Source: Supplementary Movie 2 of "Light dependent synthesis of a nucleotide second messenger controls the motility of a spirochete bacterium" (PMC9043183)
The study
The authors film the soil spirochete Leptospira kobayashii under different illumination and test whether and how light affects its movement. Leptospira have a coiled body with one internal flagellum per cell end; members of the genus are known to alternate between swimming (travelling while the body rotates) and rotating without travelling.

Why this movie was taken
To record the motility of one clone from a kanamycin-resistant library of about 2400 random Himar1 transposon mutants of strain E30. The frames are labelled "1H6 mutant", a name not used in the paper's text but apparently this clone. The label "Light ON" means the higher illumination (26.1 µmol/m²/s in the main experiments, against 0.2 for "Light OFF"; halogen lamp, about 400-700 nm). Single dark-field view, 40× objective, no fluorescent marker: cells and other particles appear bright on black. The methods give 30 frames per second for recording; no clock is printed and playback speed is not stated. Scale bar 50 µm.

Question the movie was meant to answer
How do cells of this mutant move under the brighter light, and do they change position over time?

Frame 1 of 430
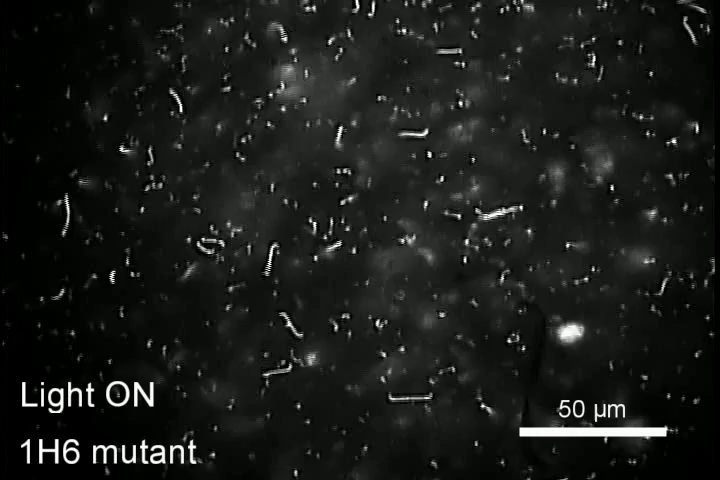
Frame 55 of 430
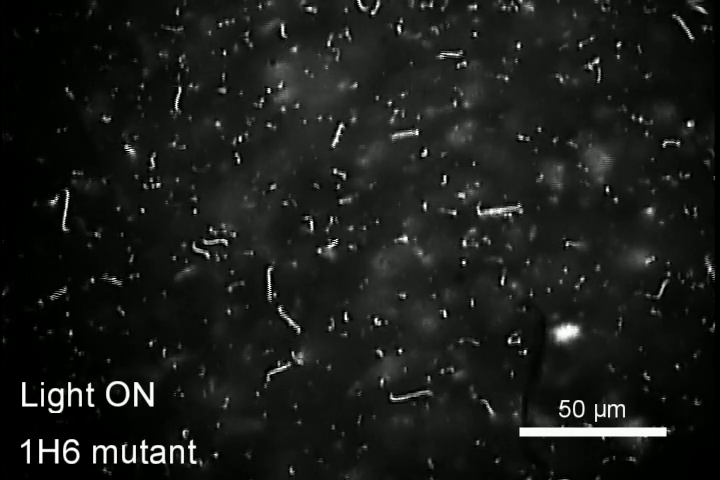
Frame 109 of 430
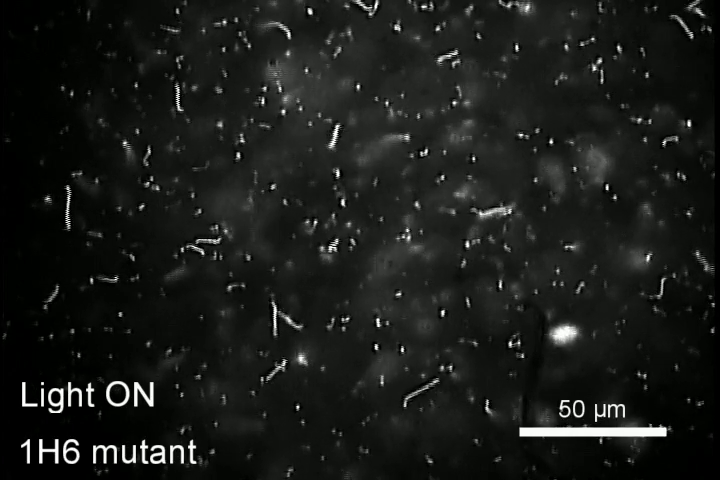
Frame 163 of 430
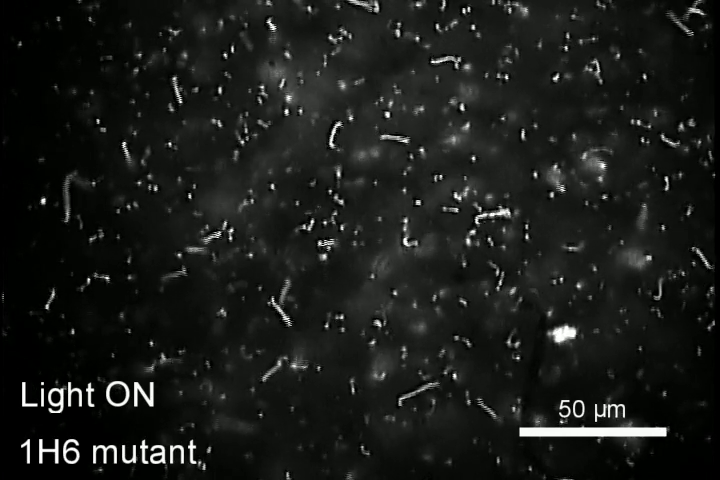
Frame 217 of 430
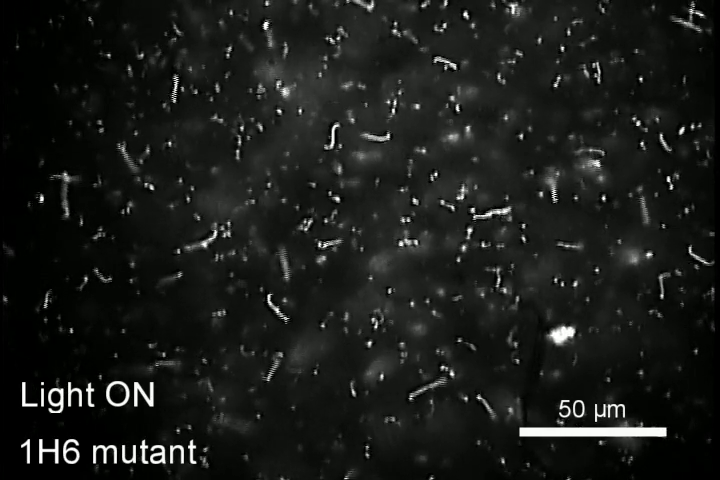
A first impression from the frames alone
The clone can swim, but under bright light it rarely does so, resembling unlit wild type. Seen: most long cells reshape their ends in place. Only a main swimmer, its neighbour and a second traveller clearly make runs, at roughly 5-9 µm/s for the main swimmer if playback is real time. The earlier rough tracking put about 4% of 0.7 s windows above 4 µm/s here, against about half in wild type after Light ON and about 15% before it. Established: visible light normally induces smooth swimming in this species. Inference: working motors with rare asymmetric drive point to a defect in light sensing or in signalling to the motors, rather than a broken motor.

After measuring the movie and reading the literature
Light-blind spirochete mutant still swims, but rarely
Under bright light that makes normal cells swim off, most cells of this mutant wriggle in place and two of about 25 followed make clear runs, which is the defect the source paper already reports and traces to a missing light-linked enzyme.

Leptospira kobayashii mostly wriggles in place in dim light and swims away when the light comes up. The first reader said this clone, filmed in bright light, can swim but rarely does, and suspected light sensing or signalling rather than a broken motor. The rare swimming is confirmed, the cause is supported by the paper's own experiments, and both are already its published result.

Two points go against the wording. The mutant is not quantitatively like unlit wild type here: 3 of 51 tracks contain a run, against 4 of 14 in the unlit wild-type scene, and its track speeds are lower. One field each, with different crowding and exposure, cannot say whether that is biological. And the 'second traveller' moves at only about 3 µm/s and fails the run test.

The contrast with lit wild type is large. Runs occur in 12 of 18 of its tracks; windows above 4 µm/s are 65% against 2.8%; and the slope of mean square displacement, which does not depend on playback speed, is 1.75 against 0.77. The paper's medians for wild type are 1.75 lit and 0.68 unlit.

The mutant cells are active. Their axes swing by 4.6 degrees against 4.5 in unlit wild type, and hooked ends flip within a few frames. The three run tracks belong to two cells among about 25 followed at once: a clear swimmer at 7-8 µm/s and a marginal neighbour. Stuck cells may lower the count; this was not tested separately.

The movie has no unlit mutant scene and no rescue, so the mechanism is untested in it. The paper supplies both. It picked this clone because it 'retained motility but lacked photoresponsivity' and cites this movie. Figure 2 shows flat traces, no speed increase, missing LprA with FlaA2 present, and rescue by lprA. A cAMP analogue raises mutant speed from about 3.5 to 12 µm/s, also in dim light, and GFP-tagged LprA restores the response. Movie 3's label ties 1H6 to Prd. The cAMP link stays indirect, since no light-driven rise was detected in L. kobayashii itself.

One mismatch remains. The discussion says the mutant 'cannot migrate by swimming (Movie 2)', yet the movie holds one obvious swimmer. Spontaneous runs also occur in wild type before the light step, where the supplement reports none detectable at 0.2 µmol/m2/s. Light-triggered cAMP may therefore shift the odds of swimming rather than permit it, but one clear cell in one field corrects a phrase and does not make a discovery.

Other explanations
Motor or flagellar defect: <3%. For: 48 of 51 tracks do not run. Against: cells writhe as much as unlit WT, one cell reaches 7-8 µm/s, FlaA2 present, cAMP analogue restores speed.
Cells stuck to glass or debris in a crowded field: perhaps 30% that it lowers the count materially, and could explain why the mutant is quieter than WT OFF. Not separately tested. Against as the main cause: ~100 cells in three experiments do not speed up, and lprA rescues.
Tracking artefact (fused objects, unmatched exposure): contributes to the size of the differences, not their direction; runs and non-runs are visible by eye.
Slow-motion playback: would raise all mutant speeds; MSD slope is independent of it.
Photodamage: supplement sees lower speed only at 292.8 µmol/m2/s, with slope still near 2, not 0.77.

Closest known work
PMC9043183 (source paper, opened): same clone, same movie, same conclusion, with gene and rescue. Left over: it does not mention the few runs. PMC13079933 (Vibrio cholerae, light-raised cAMP increases swimming speed, cyaA deletion abolishes it; abstract read; opened only by keyword in a check, no match for Leptospira): similar logic in another bacterium, 2026. PMC3224694 (L. interrogans fliY motor-switch mutant; opening only, a check, not opened): the kind of motor mutant excluded here.

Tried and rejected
Drift, duplicated frames, splices: none that matter. Response to the late brightening: no change, too short to use. Movie 3 for swimming: not usable. Unfiltered tracks of all elongated objects (2.1%, 13.0%, 61.9%) gave the same order. 'Same as unlit WT' as a quantitative claim: rejected by a check for these two fields. Third traveller as a run: failed the run test. Tracks 89/90 begin around the cells' crossing, so identity was taken from the frames. Three literature searches.

